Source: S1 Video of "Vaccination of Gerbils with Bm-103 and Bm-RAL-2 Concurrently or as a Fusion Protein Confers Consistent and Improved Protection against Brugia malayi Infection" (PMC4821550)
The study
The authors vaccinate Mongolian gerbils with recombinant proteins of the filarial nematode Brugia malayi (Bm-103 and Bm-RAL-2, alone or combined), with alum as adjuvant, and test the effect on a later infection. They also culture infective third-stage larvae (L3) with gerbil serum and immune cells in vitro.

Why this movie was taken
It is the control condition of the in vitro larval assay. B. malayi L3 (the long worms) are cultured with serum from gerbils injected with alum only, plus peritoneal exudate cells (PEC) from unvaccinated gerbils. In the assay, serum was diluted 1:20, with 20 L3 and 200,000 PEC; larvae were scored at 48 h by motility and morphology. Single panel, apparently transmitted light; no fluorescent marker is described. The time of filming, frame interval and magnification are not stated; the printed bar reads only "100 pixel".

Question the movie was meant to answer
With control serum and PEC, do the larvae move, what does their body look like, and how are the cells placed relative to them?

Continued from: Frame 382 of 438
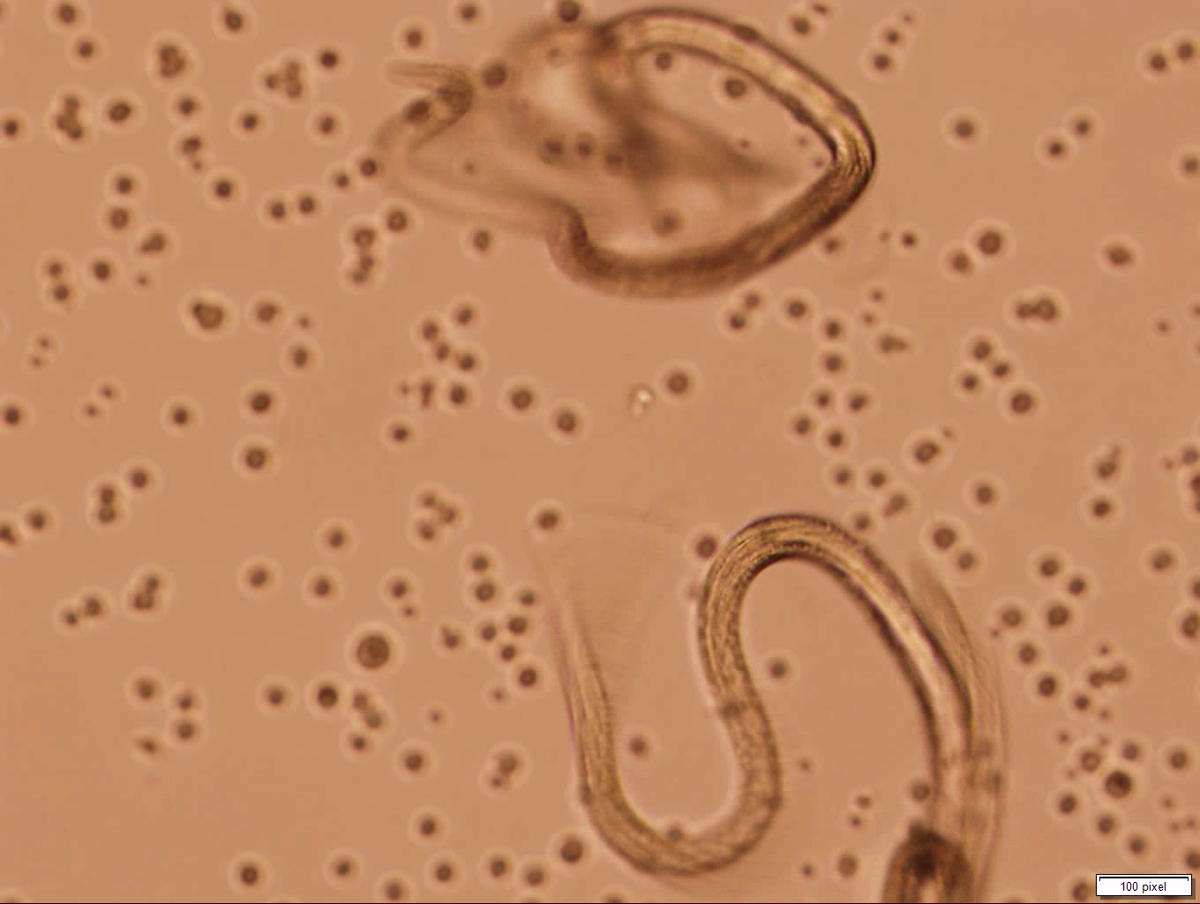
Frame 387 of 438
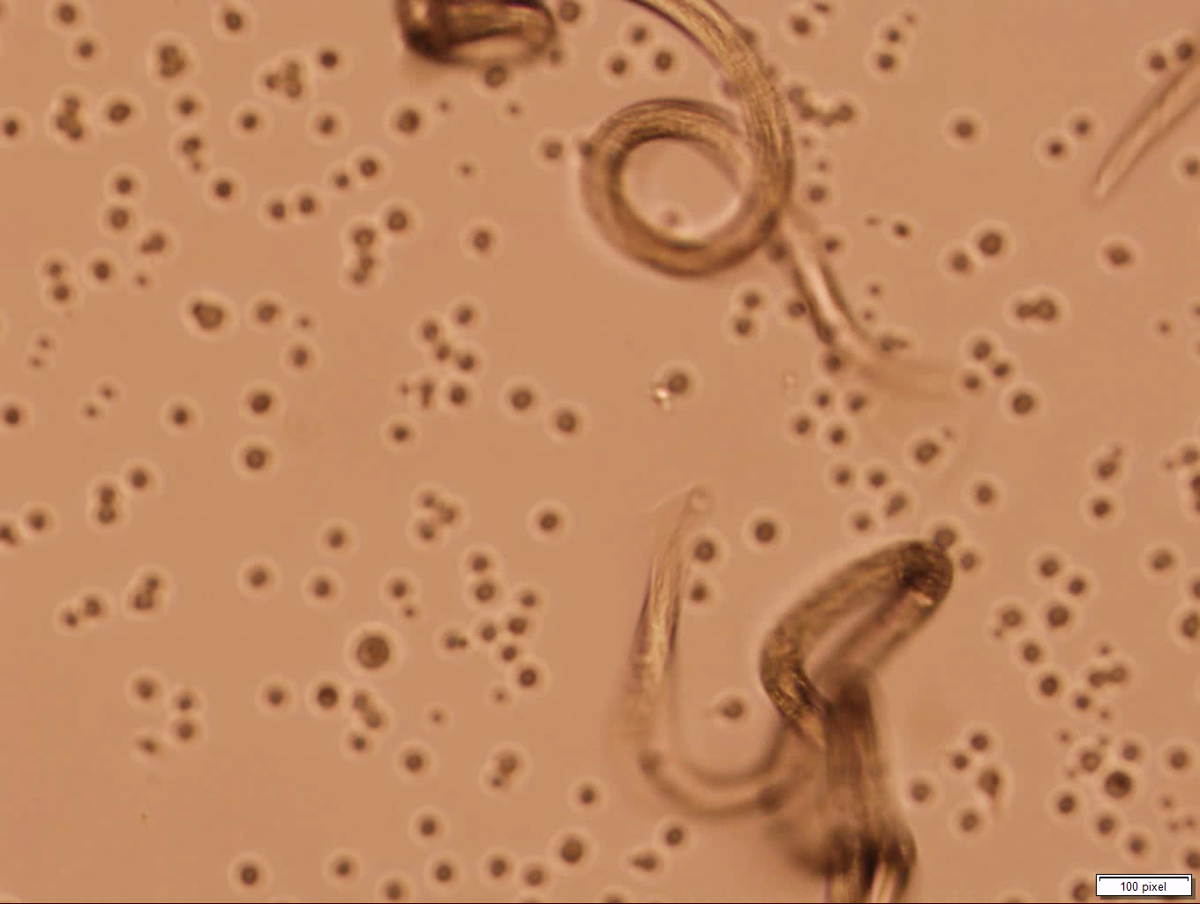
The two larvae go on changing shape independently. The upper one gathers its broad loop into angular folds, pulls part of the body toward the edge of the view, and winds the rest into a nearly circular ring, with a tapered end crossing out and lashing. The lower one swings its tapered end across its body and back while its arch narrows, then collapses into a steep hairpin. Slow curling in one region alongside fast whipping in another again points to locally controlled muscle. The slender tip at the field's side returns, so three ends are in view at once and at least two larvae are certain. It may be a third larva, but each of these two is long enough for its other end to reach there.

A dark spot on the lower larva's S-bend stays put as the body slides away, and is uncovered as an exudate cell. The knob at the new hairpin's tip likewise matches a cell already lying there. Both are overlap, not attachment, so even repeated passes leave no visible cell coat in control serum.

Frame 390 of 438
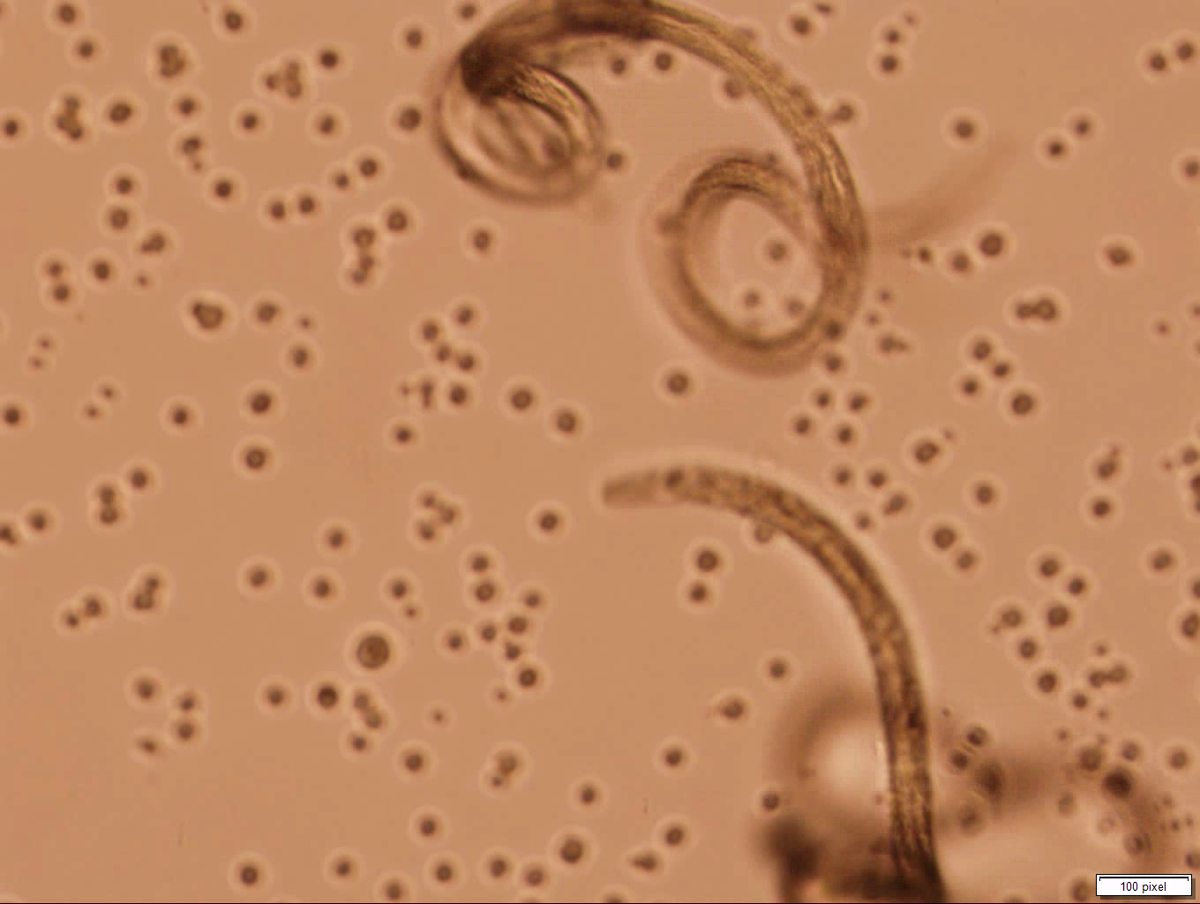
The lower larva releases its hairpin at once and becomes a smooth S with its end lashing. It then stretches into a long, gentle arc and bends over at the tip, while the rest of it, or possibly another body, coils out of focus behind. Such quick recovery from a steep fold again fits elastic recoil once contracted muscle relaxes. Held in focus, the extended part has smooth parallel edges, a paler core that is probably the gut, and a bluntly rounded end. Earlier needle-like tips may therefore owe some of their shape to tilt and speed. The upper larva opens its ring into a long loop and re-forms one beside a second coil, as a slender end whips outward. The side tip has gone, leaving a third larva unconfirmed.

The exudate cell at the hairpin's tip stays in place, confirming overlap. The pair of cells the lashing end swept past also holds position, so these passes leave no visible attachment in control serum.

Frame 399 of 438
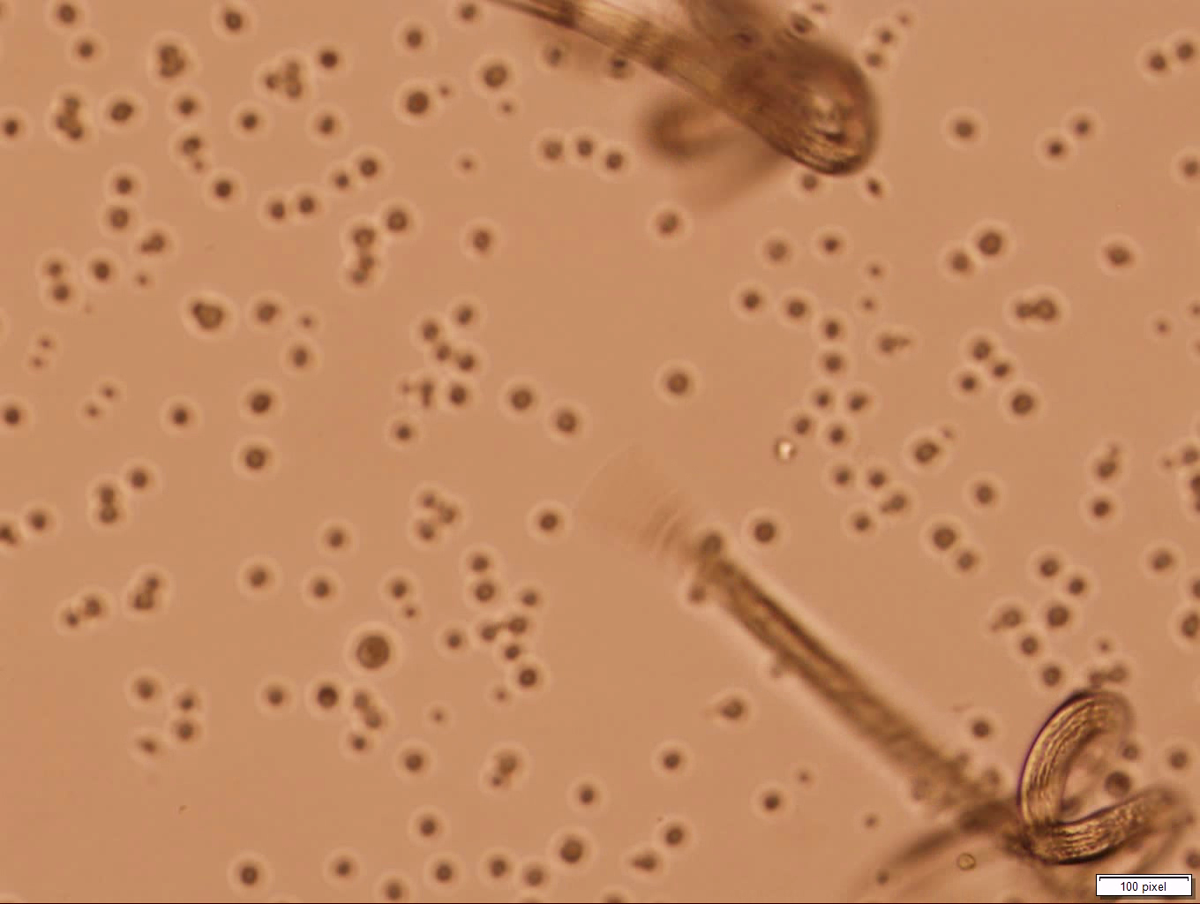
The lower larva divides its work along its length: it holds one long stretch almost straight while its free end flicks and the rest coils. The arm swings from an arch to a diagonal, staying sharply outlined as its tip blurs into a fan, probably because sustained muscle tone stiffens the trunk against internal pressure while local contractions drive the end. The arm now runs visibly into the tight fold behind it, favouring one body over the second I left open. That fold then opens into a sharp C, with orderly lengthwise lines and no collapse. Meanwhile the upper larva packs its two rings into stacked folds, then stretches into a straight arm with a U-turn.

Exudate cells seen inside the upper ring stay in place once it leaves, and a cell bordering the lower arm is left behind, so both were overlap. A refractile particle shifts near the flicking tip, probably stirred. Control serum still yields no visible coat.

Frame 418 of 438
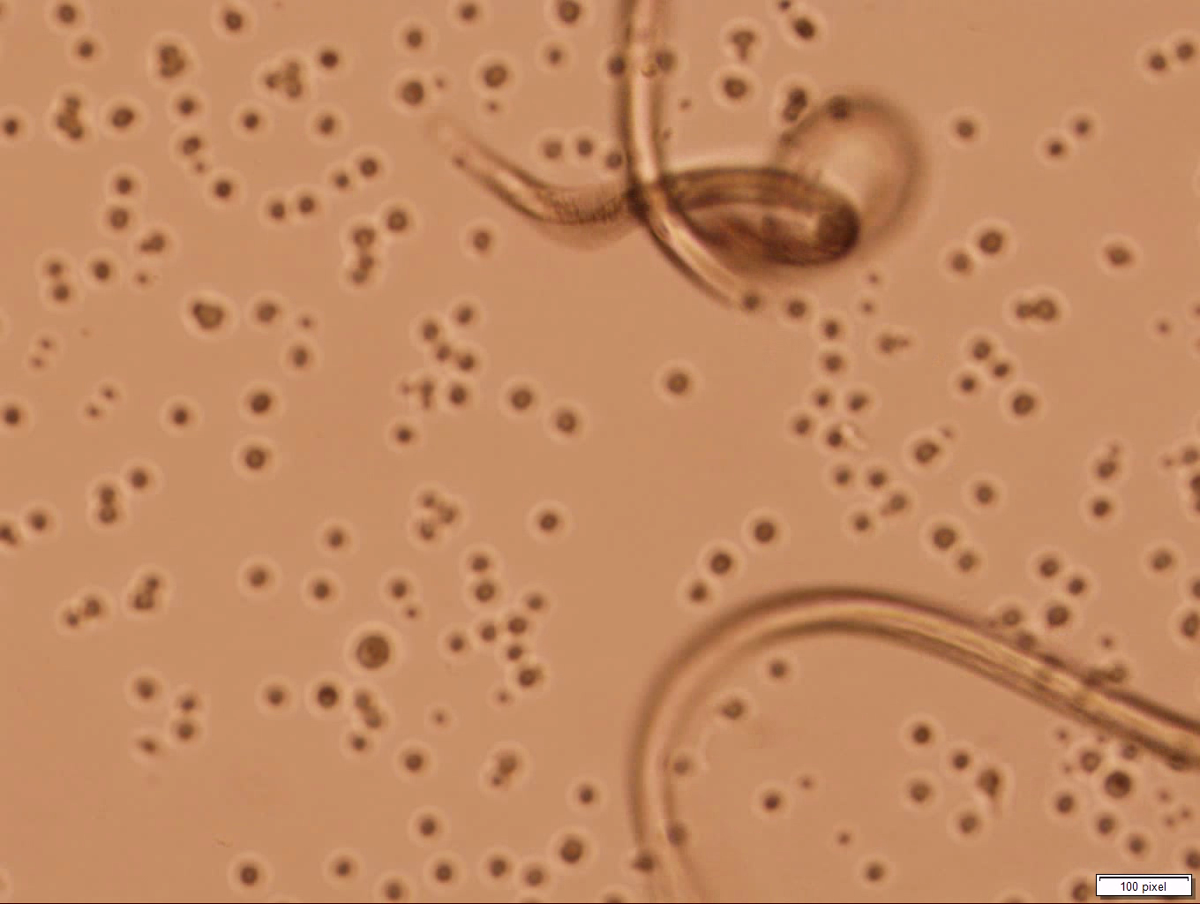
Both larvae keep alternating extension and coiling right to this late point in the movie, with no sign of slowing. The lower one swings its free arm down, back up and then upright while the coil behind it opens. It then folds into a loose hairpin and unrolls into a wide arch that rises out of focus and returns with smooth, parallel walls, so the sharp C left no kink. The upper larva packs into a dense knot, spreads into overlapping loops that blur with speed, and re-forms a tight turn beside a defocused ring. Two narrowing stretches cross there, which could be both ends of one L3 or a second worm.

Exudate cells uncovered where the lower coil lay are round and in ordinary groups, and a cell beside its arm stays behind. The refractile particle moves to and fro, probably in reversing currents the worms stir, while nearly all cells hold position, apart from slight shifts near swept areas. Control serum still yields no visible coat or convergence, though settled cells have limited contact with such mobile larvae.

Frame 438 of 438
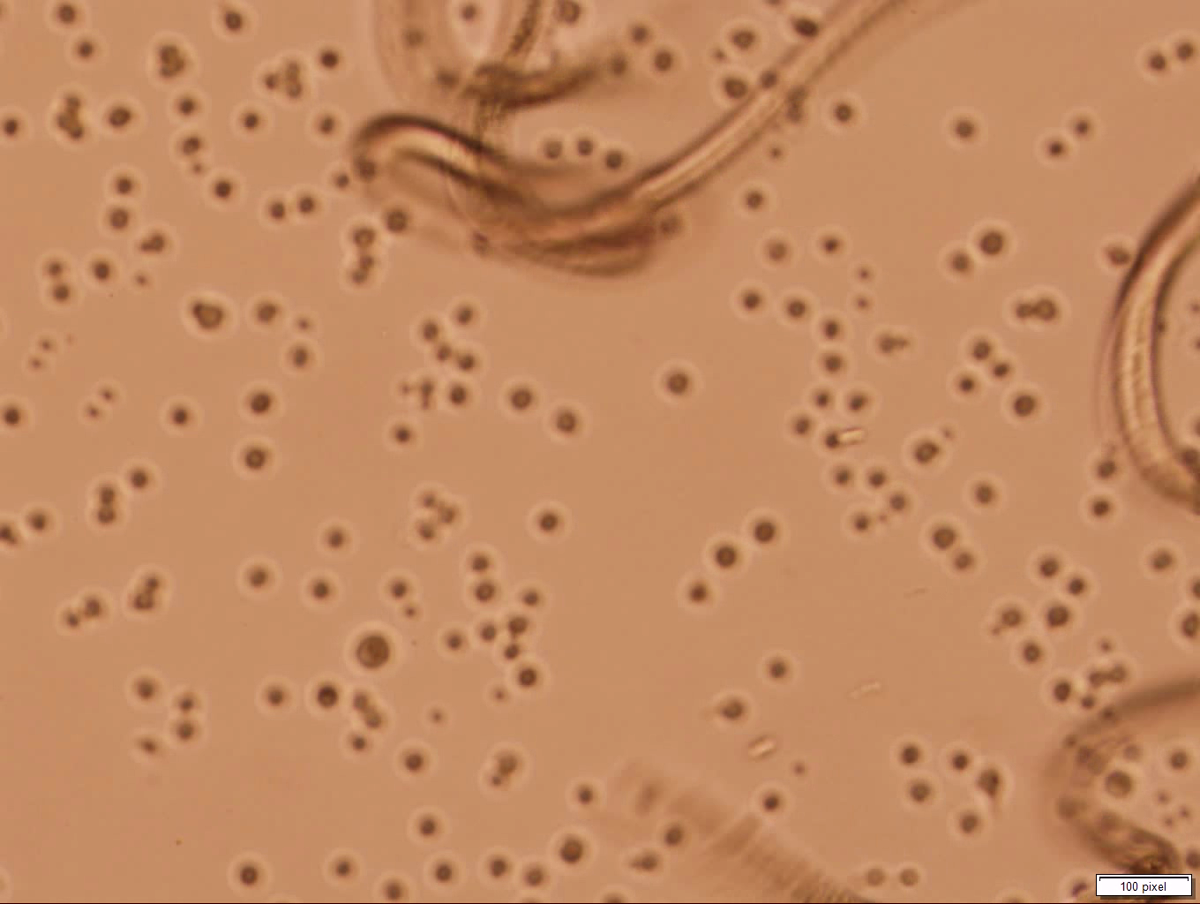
Both body groups remain strongly motile to the last frame. The upper one thrusts out a slender tapered end, draws its length into nested loops, then opens again into a long arm and hairpin. Where those folds come into focus, their edges are smooth and their lengthwise lines orderly, so repeated tight bending has left no visible body-wall damage. A blunt-ended stretch beside them could be the same L3's other end or a second worm. The lower larva collapses its arch and curls away, while a ribbed smear marks a body lashing.

Exudate cells uncovered by the loops, including the one touching the tapered stretch, stay in place: overlap again. Several refractile rods now tumble among them, so the "particle" I followed may not have been one object. They are probably stirred debris of unknown origin.

Control serum and PEC thus leave these larvae active, intact-looking and uncoated during filming. Without the filming time or a vaccinated comparison, this movie cannot show 48 h survival or isolate weak antibody targeting from limited contact.

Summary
*Brugia malayi* L3 move by bending a pressurised, cuticle-bound tube with longitudinal muscle, and they remain vigorous from frame 1 to frame 438 (real time unknown). Broad sweeps and coils come first (1-159). Later, three worm ends appear in one view (269, 336, 387), so at least two larvae share the field; each is about two view-widths long or more, so a third cannot be confirmed. In the mostly stationary views from 342, larvae pack into knots, then reopen within a few frames (349-356). By 382-399 two body groups change shape independently, with sustained bends in one region while an end lashes. Outlines stay smooth and recover after tight folding, to the end, without progressive slowing in the final still view.

The exudate cells are mostly rounded and probably settled. The view returns to the same patch: a large dark cell, several neighbours and an elongated cell recur in frames 1, 211, 356, 382 and 438, and the clump at the first larva's bend is still in place at 211. A minority of cells, often small ones, shift or arrive between visits, probably stirred by the worms. No cell coat or convergence appears.

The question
The movie answers the descriptive question clearly. With control serum and PEC, larvae move strongly throughout (56, 148, 356, 382, 399, 438). Their bodies look intact, with smooth walls and orderly lengthwise lines where focused (382, 399). Cells lie singly or in small clumps around and beneath them; apparent contacts prove to be overlap when worms move off (159, 387, 438). Brief or weak contacts cannot be excluded.

The study's companion movie, with anti-Bm-103 serum and PEC, shows that a coat would be visible here: several larvae lie still and studded with cells, although an uncoated one still thrashes among them. That contrast fits antibody-dependent attachment. Neither movie gives its filming time, few larvae are visible, and 48 h survival is not shown. Low attachment may also be the baseline for this parasite: without serum, gerbil peritoneal cells attached to only about 6% of *B. malayi* L3 (PMC7788973). The control movie therefore cannot by itself show that missing antibody explains the bare worms.

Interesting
1. Larvae hold one stretch nearly straight or coiled while an end flicks (370, 399). This could mean regional motor control. The pattern is clear, but its neural basis is a guess. Track curvature along single larvae and perturb neuromuscular transmission.

2. Larvae often pass above settled cells (266, 321), although some come into focus with them (342). Motility and depth may limit attachment, but probably not alone: cells attached to only 17% of heat-killed *B. malayi* L3 in serum-free culture (PMC7788973). In the immune-serum movie the coated larvae are still and the thrashing one is bare, which leaves open whether cells stop worms or stopped worms gather cells. Compare attachment to moving and reversibly immobilised larvae, with control and immune serum, using depth-resolved imaging and gentle mixing.

3. Most exudate cells stay rounded and keep their neighbours despite nearby larvae, although adherent macrophages often spread in other cultures. This could reflect early filming, cell composition, low activation or poor health. The rounding is clear; its cause is uncertain. Type the cells, test viability and activation, and film timed wells with and without larvae.

